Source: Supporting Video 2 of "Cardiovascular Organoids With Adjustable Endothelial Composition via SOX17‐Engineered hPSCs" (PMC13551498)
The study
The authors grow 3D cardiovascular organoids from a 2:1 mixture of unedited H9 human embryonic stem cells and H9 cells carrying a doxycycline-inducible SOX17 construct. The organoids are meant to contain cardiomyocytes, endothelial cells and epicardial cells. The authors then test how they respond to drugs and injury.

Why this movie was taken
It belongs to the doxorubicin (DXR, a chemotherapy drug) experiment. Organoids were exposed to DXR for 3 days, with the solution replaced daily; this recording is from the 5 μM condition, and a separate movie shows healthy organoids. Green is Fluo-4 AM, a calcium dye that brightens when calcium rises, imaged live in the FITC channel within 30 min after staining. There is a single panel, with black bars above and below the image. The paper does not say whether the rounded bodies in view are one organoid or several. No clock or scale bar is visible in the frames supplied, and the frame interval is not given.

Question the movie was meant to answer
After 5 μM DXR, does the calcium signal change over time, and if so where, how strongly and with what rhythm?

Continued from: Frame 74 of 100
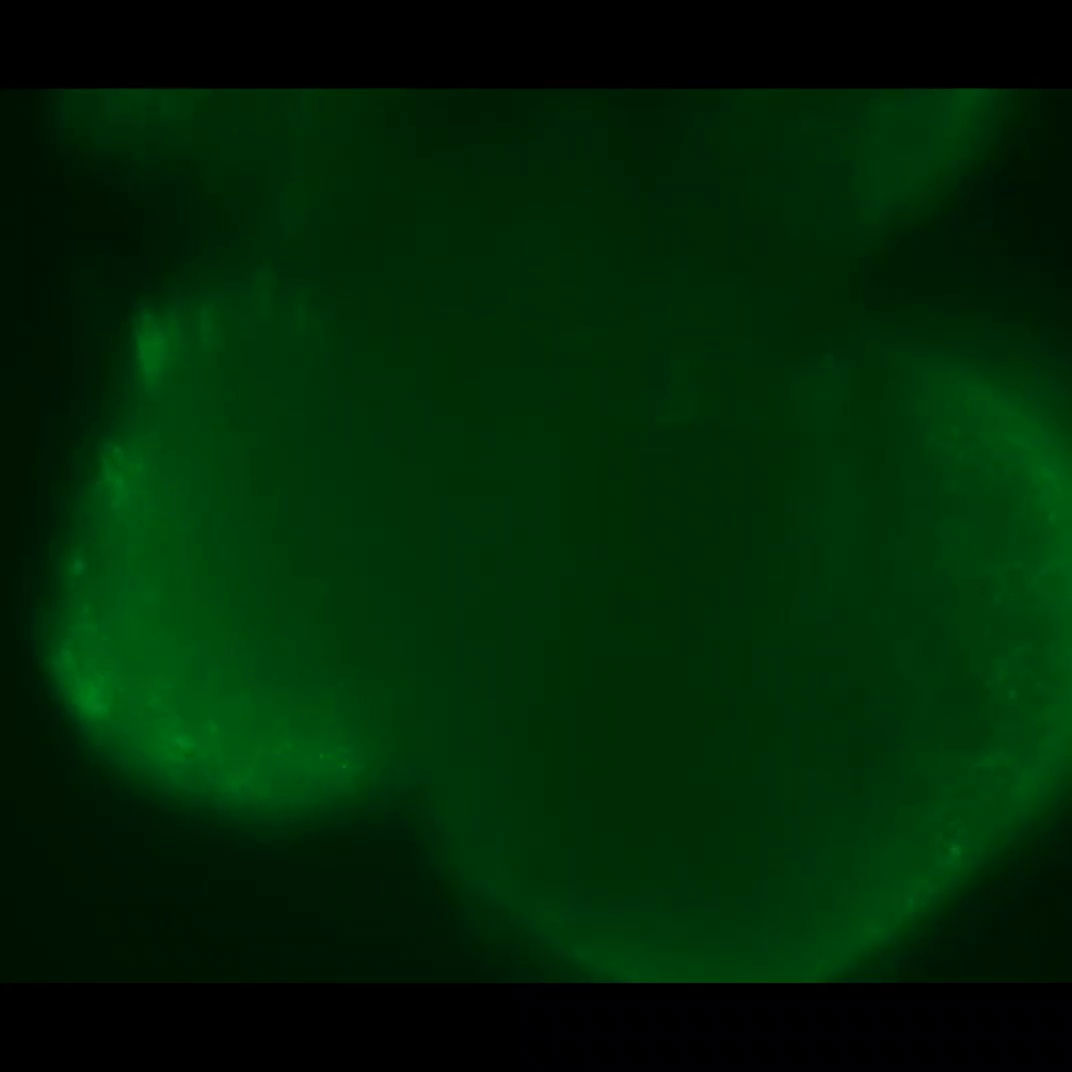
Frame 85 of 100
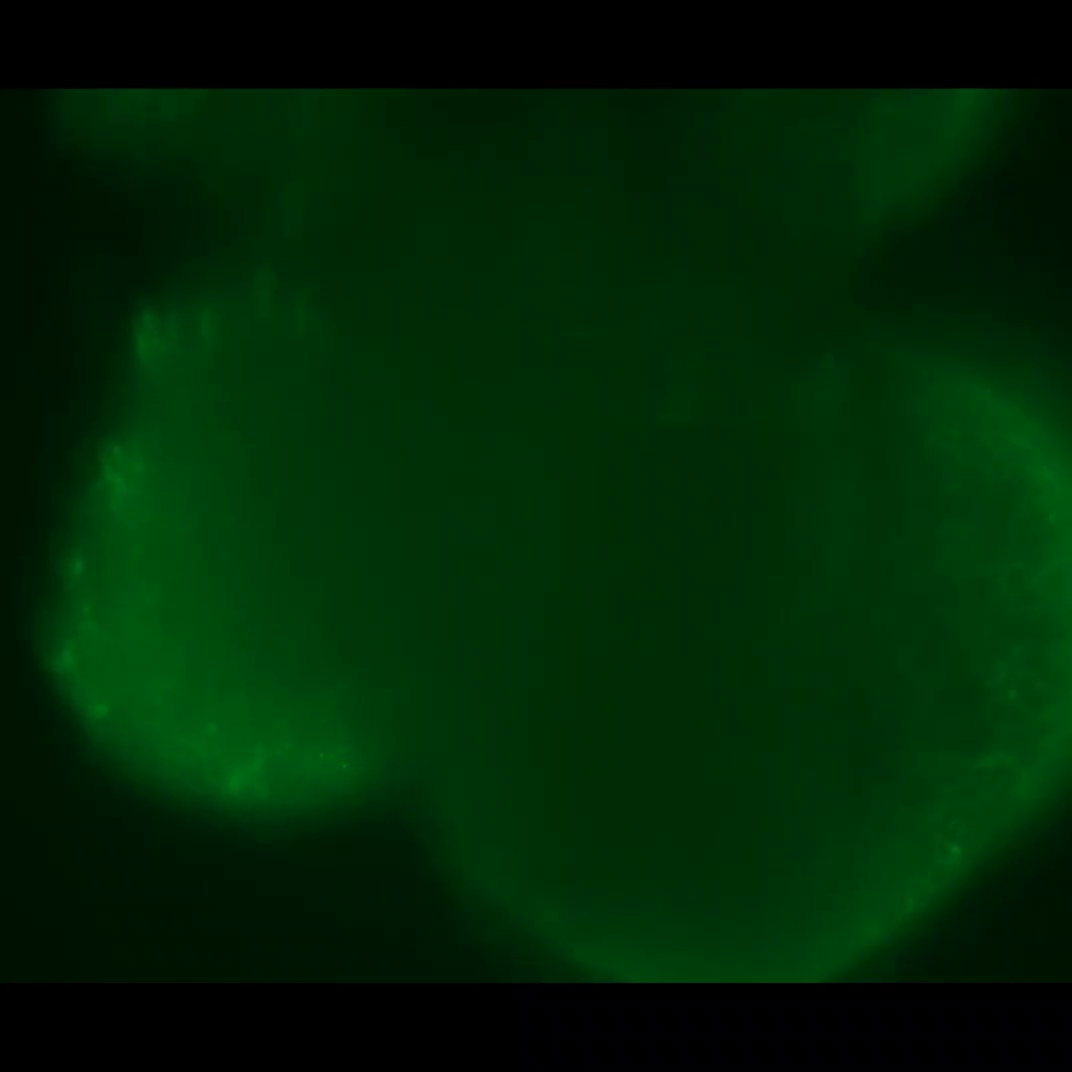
The elongated cell or small cluster has completed another cycle and fired for a fourth time, which strengthens the case for a local oscillator. It is near its neighbours' level at frame 76, sharply bright by 78, and fades through 85. This rise comes about 21-22 frames after the third, following gaps of 25 and 22. The wider end at the margin again leads, with the inward branch lit too.

Its compact neighbour does not fire this time. The glow that precedes the elongated cell comes from the separate site just inward of the compact cell and fades by about 83. The compact cell has thus fired with the elongated cell's first and third rises and skipped its second and fourth. A cell with roughly twice the period, or one too slow to recover for every cycle, would explain that; it is not needed to trigger the elongated cell.

The patch farther along the margin clears to a residual spot by about 82-84, and the top site declines, while the slow small cell stays raised. A small cell at the patch's outer edge instead stays modestly bright after the patch has cleared, which suggests sustained calcium elevation there. The near-coincidence was not followed by a shared beat. No twitch is visible, and the larger neighbour stays quiet.

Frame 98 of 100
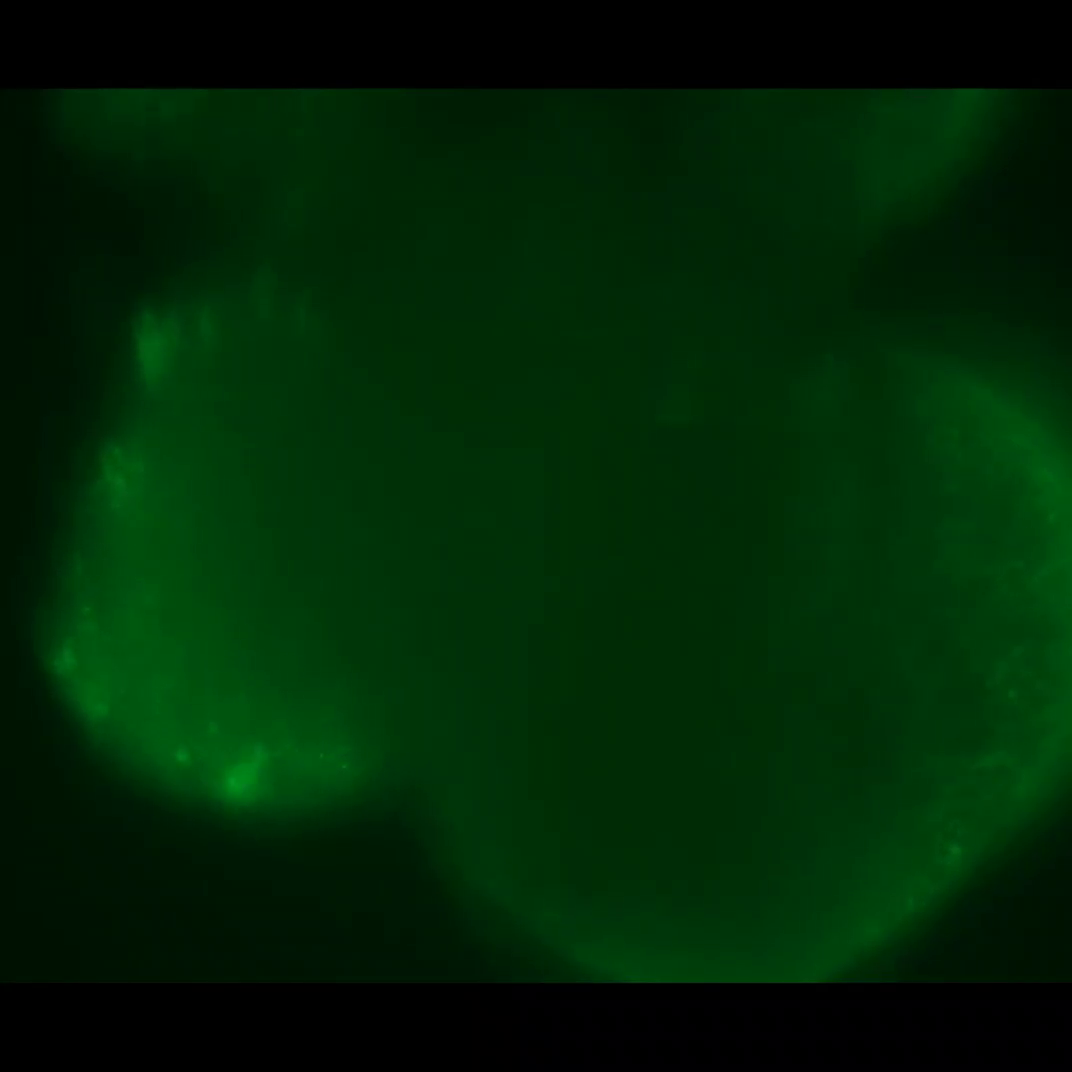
The elongated cell or small cluster has cleared its fourth calcium rise and fired a fifth time, so store refilling and release, or slow pacemaking, still work at this site. It is near its neighbours' level by frames 89-94, starts rising at 96 and is bright at 98. Its gaps now run about 25, 22, 21-22 and 19 frames, so the cycle is shortening, perhaps through faster calcium entry or refilling, while each rise stays about as large relative to rest. The compact neighbour fires for the third time, visible from about 89 and bright at 94, some 38 frames after its last rise. It leads by five to six frames, against about two in its previous firing and almost none in its first. That growing lead, with every second cycle skipped, fits a separate slower oscillator better than a fixed trigger.

The slow small cell fades toward rest, reaching it by about 95, while the small cell at the patch's outer edge stays raised. The top site flares at 97-98, about 24 frames after its last rise, and the patch farther along the margin is starting up. This second near-coincidence cannot distinguish drifting independent oscillators from growing coordination. With no tissue-wide wave or twitch and a quiet larger neighbour, no organised heartbeat is visible; doxorubicin's role remains unresolved.

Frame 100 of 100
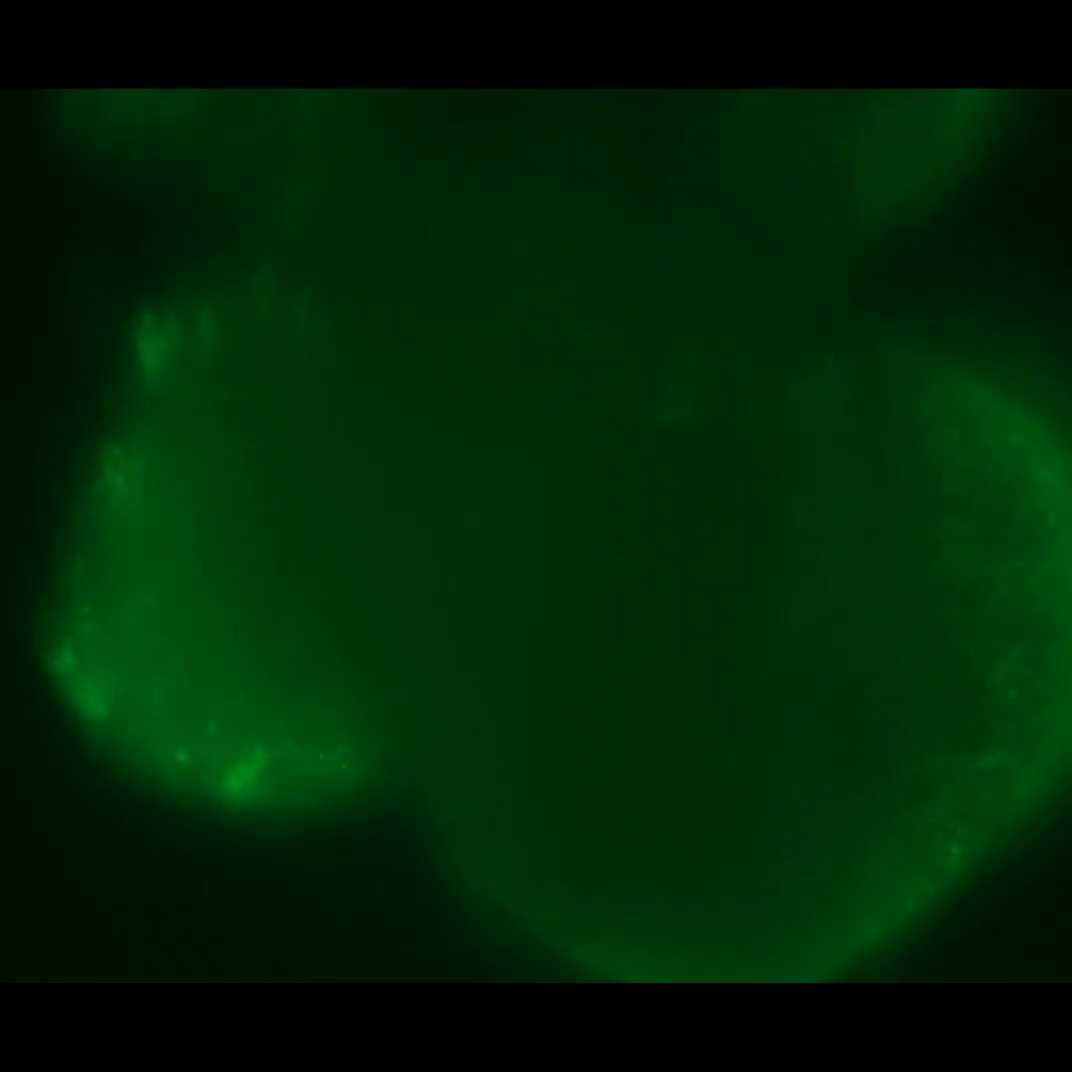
The patch farther along the smaller lobe's lower margin has now fired, turning its start at frame 98 into a clear calcium rise by 100. It broadens from a small residual spot into a wedge of raised signal, about 27 frames after its previous rise, following gaps of roughly 32 and 25. The patch has therefore fired four times while the elongated cell or cluster fired five, which argues against one-to-one pacing and favours separate local cycles of release and refilling that sometimes coincide.

In the elongated cell, the wider end at the margin dims slightly while the inward extension, which brightened just after it, holds its level, so the leading end is probably clearing first. The top site stays raised.

The movie thus ends with calcium handling still active at scattered surface sites, but with no tissue-wide wave, visible twitch or clear transient in the larger neighbour. In the paper's recording of healthy organoids, by contrast, the whole visible rim brightens and dims nearly together six times in 72 frames, and the tissue shifts slightly on most upstrokes. Loss of a shared beat is therefore the clearest difference. Whether doxorubicin uncoupled or killed cardiomyocytes, or these are non-muscle cells left active, needs replicates and cell-type markers.

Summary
In beating heart muscle, electrical excitation opens calcium channels, sarcoplasmic reticulum release amplifies the signal, and gap junctions spread excitation so coupled cells rise and contract together. The paper's healthy movie shows this: the whole visible rim rises and falls together, with small movements. Here, after 5 μM doxorubicin, scattered surface cells on the smaller lobe instead raise and clear calcium locally. Fast rises and slower falls probably reflect store release or calcium entry, then pumping and refilling.

An elongated cell or small cluster is freshly bright around frames 10, 34, 57, 78 and 98. A compact neighbour fires with its first, third and fifth rises only. A patch farther along the margin rises around 14, 45, 71 and 98. A site at the top of the lobe is bright at frame 1 and again near 41, 74 and 98. A small marginal cell stays raised much longer, in the opening frames, from about 27 into the 50s and from 69 until about 90. Near-coincidences around 74 and 98-100 never become a tissue-wide wave, and no twitch is visible. The larger neighbour shows no clear transient.

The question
The movie answers this partly. Calcium changes repeatedly, but only at scattered surface sites on the smaller lobe. The elongated cell is low at 25, fading from a rise at 63 and 85, and bright at 100. Its intervals are about 25, 22, 21-22 and 19 frames, against 32, 25 and 27 for the patch, so there is no shared rhythm. Above background, the elongated cell's signal rises about 50% each time without running down, and the other sites' by roughly 30-45%. The diffuse signal drifts down by about 12% in the smaller lobe and 4% in the larger rim, without pulses, as bleaching or dye loss would give.

The authors describe reduced transient amplitude after 5 μM doxorubicin. In other work, 5 μM doxorubicin lowered Fluo-4 transients in isolated stem-cell-derived cardiomyocytes [PMC8904375]. In this pair of movies the clearest difference is loss of the shared beat; absolute amplitudes cannot be compared because exposure and dye loading may differ. Without a frame interval, rates are unknown. One treated and one healthy recording cannot prove that doxorubicin caused the pattern or identify the cells.

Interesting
First, the elongated cell's cycle shortens by about six frames, and later gaps are also shorter than the first at the compact cell (45 to 38), the patch (32, then 25 and 27) and the top site (33 to 24), though not at the slow cell. Several sites quickening together suggests a common cause, such as illumination, warming or recovery from staining. I am fairly sure of the elongated cell's trend; the others rest on two or three intervals. Longer recordings at different light doses, with IP3-receptor, ryanodine-receptor or SERCA block, would test it.

Second, the compact cell fires on every other cycle of the elongated cell, with a lead that grows from almost none to two and then five to six frames. Two independent oscillators with periods near 1:2 would explain this, as would weak coupling to a cell that recovers slowly; the drifting lead favours the first, with moderate confidence. Cross-correlation over many cycles, gap-junction block, apyrase to remove ATP, and ablation of the neighbour would separate these.

Third, transient duration differs between sites: the slow marginal cell stays raised for over 20 frames, and a cell at the patch's outer edge stays raised from about 80 to the end. This could mean different cell types, slower clearance or injury. Slow oscillations without contraction occur in differentiating human cardiac stem cells, where sodium-calcium exchange and IP3 stores contribute [PMC7646077], so the active cells need not be beating muscle. Staining the imaged cells for troponin T, CD31 and WT1, plus a death dye, would help.

